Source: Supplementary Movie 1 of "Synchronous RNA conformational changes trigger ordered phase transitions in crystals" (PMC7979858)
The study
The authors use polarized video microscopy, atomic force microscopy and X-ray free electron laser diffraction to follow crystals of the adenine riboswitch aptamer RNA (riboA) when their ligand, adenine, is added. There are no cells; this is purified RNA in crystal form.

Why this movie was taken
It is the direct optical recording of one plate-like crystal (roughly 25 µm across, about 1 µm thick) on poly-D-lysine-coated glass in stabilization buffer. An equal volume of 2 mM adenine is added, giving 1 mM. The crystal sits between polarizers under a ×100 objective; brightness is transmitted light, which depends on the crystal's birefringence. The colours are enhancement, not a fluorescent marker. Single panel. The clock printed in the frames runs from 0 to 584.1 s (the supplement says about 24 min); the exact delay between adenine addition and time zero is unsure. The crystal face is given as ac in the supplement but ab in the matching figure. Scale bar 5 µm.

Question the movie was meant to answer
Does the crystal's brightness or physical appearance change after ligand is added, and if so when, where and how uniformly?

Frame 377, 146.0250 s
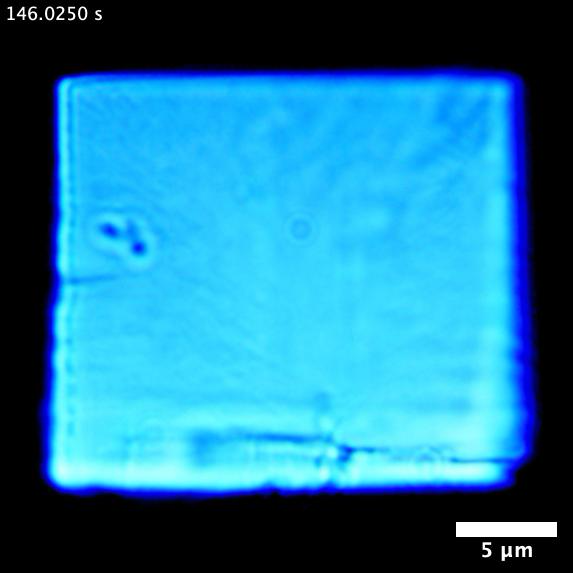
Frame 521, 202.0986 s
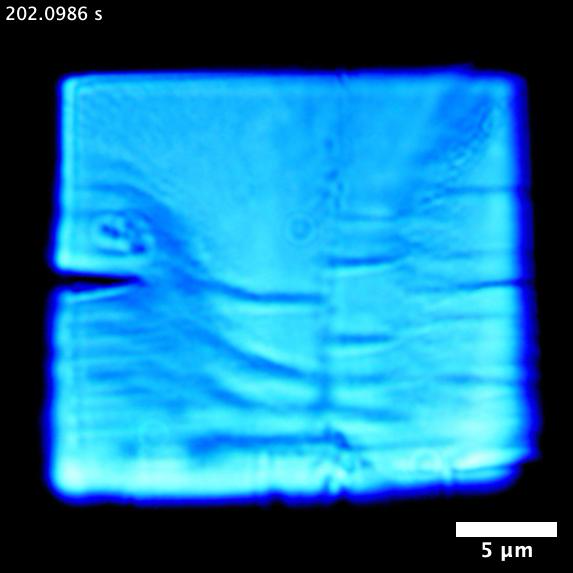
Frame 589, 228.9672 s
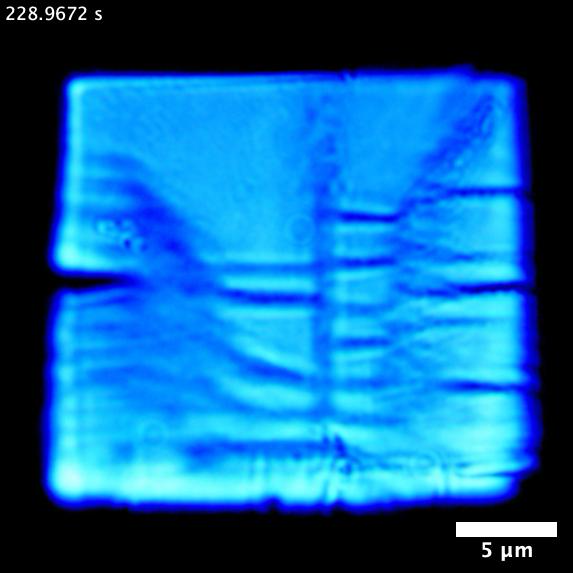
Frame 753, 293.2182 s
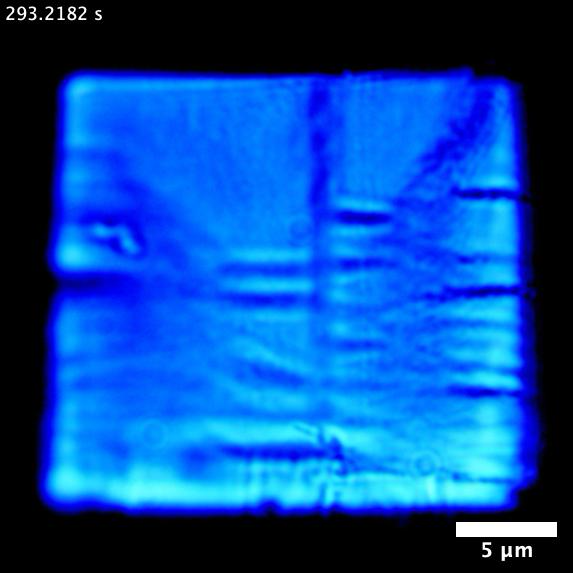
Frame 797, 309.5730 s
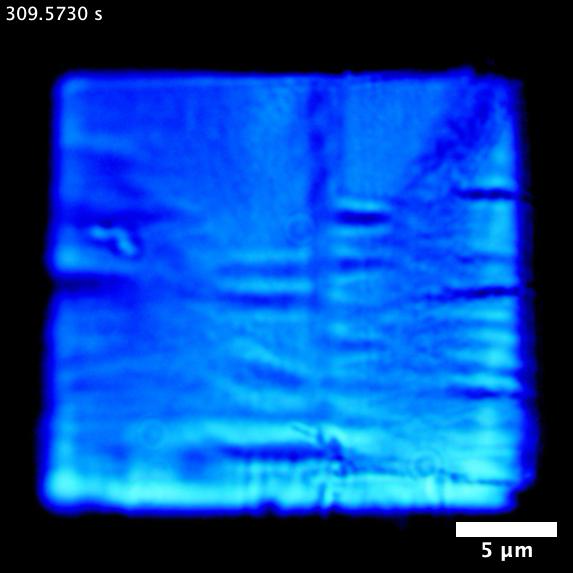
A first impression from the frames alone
Edge cracks sit near the half and quarter points of the crystal's length. Seen by eye: the first crack enters the left edge almost exactly midway between the top and bottom edges. The right edge later shows three main cracks at roughly one quarter, one half and three quarters of the same length, the middle one level with the left crack and faintly traceable early. All are widest at the edge and stop inside. The notes treat the crack sites as unexplained. Established mechanics: a layer stretched through its bond to another layer tends to crack near the middle, then near the middle of each fragment. Inference: the margin is put in tension by a lengthening interior (or by attachment to the glass), so geometry and stress transfer may set the crack sites more than ligand entry or old damage does. One crystal with few cracks could match by chance.

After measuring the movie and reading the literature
Ligand-swollen RNA crystal cracks near mid-edge first
In one RNA crystal that lengthens after its ligand is added, both side edges crack first near mid-length and one of them later about a quarter of the way from each end, but these sites also lie near small old dents, so it is untested whether geometry or old damage chose them.

What cannot be tested comes first. This is one crystal, and neither of the other two movies can show edge cracks. A rule for crack sites needs many crystals, free and attached. The one test of old damage that could be run does not favour geometry clearly: the four main sites lie closer to old edge dents than chance if every small dent counts (P=0.015), less convincingly if only clear dents do (0.06-0.17).

Within this crystal the described pattern is there. The left edge cracks at 0.49 of its length from frame 361. The right edge darkens at 0.50 from frame 412, then at 0.73 and 0.28 about 28 s later. The mid-length site comes first on two of two edges, and four of four main sites lie within about 0.03 of a half or quarter point. But those sites were picked as strongest: only three of six strong right-edge lines fit, two misfits begin together with the quarter lines, and a quarter-point pair forms on one edge of two. On the left only faint lines darken near those points, before the right mid crack, without a visible gap. Random placement gives such a fit in 0.2-2% of cases, or 15% if cracks strongly avoid one another.

The mechanical idea has direct but partial support. The interior lengthens before the margins: at frame 430, +3.2 pixels at x=150 against -0.2 at the left margin, and on the right +1.9 at x=300 against +0.5 at x=440. The left crack becomes a real gap that takes up roughly 0.6 to 1.5 of that margin's lengthening, depending on the cut-off, then narrows while the crystal stays long. Against this, no lengthening beyond error is measurable when the first dark line appears, the right-hand lag is broad rather than confined to a rim, and openings on the right are not distinguishable from dark lines in a painted control. That the lag causes the tension, and that glass adhesion does not, is inference.

The source paper says only that the crystal fractures; Fig. 1a shows the lines unmarked, and Supplementary Figs 1, 2 and 6 do not treat them. The nearest paper, on the same RNA crystals, reports fractures that anneal and transitions beginning at an edge defect. Parallel edge cracks from chemical lattice strain and cracking between earlier cracks are known elsewhere. What remains new is the position, order and margin lag in one crystal: a modest new case of a known kind, with defects still a serious rival.

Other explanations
1. Old defects alone set the sites (about 0.3). For: left crack on a recess, faint older lines at the right quarter sites, site-recess match P=0.015 over all recesses; riboA transitions can start at a defect (PMC8256710). Against: P is 0.06-0.17 with only clear recesses; the right mid site has only a 0.2 px recess; the equally deep left recess at 392 and darker old right lines at 353 and 460 did not become main new cracks.
2. Chance alignment or selection (about 0.1). For: 3 of 6 strong lines, one crystal; P about 0.15 under strong crack repulsion. Against: the three are the darkest and the middle leads on both edges.
3. Glass attachment supplies the tension instead of a lagging margin (not separable here; compatible with the best reading on sites). Against: earlier interior lengthening is seen directly; detachment could still explain closing.
4. Dark lines without opening: under 0.03 for the left crack (intensity falls to background). For the right lines flow steps of 2-5 px (TV) are no larger than painted lines give (3.5-4.2 px), so their opening is unproven.

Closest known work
Nearest: PMC8256710 (opened, keyword passages): riboA crystals show stress fractures on transition, waves begin at an edge defect, many fractures later anneal. Same: material, fracture, closing. Left as new: crack positions along the edge, the mid-then-quarter order, and the margin lagging the interior, in one crystal.
PMC8248999 (opened, passages): cracks in larger riboA crystals attributed to defects and weak points; no positions.
PMC9424638 (opened, passages): severely cracked areas left out of analysis.
PMC6394742 (opened, passages): chemical lattice strain makes nearly equally spaced parallel edge cracks in feldspar; there the rim contracts, here the interior lengthens first.
PMC11389785 (opened, passages): new cracks between old ones halve the spacing in drying colloid.
PMC6015027 (opened, passages): regular cracks in stretched metal films; edge roughness not the key factor there.

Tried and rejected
Block-matching strain maps passed a synthetic stretch but were too noisy on real frames; not used. ILK flow was unstable even in the control. TV flow makes false steps at painted dark lines, so only the left step is used. My earlier statement that the left gap equals or exceeds all the margin's lengthening is narrowed: it depends on the cut-off. My earlier statement that the left edge has nothing at the quarter points is corrected: faint dark lines, no visible gap. A check returned no output and was rerun smaller as a check. Movie 3 checked for mid-edge cracks: unresolved.

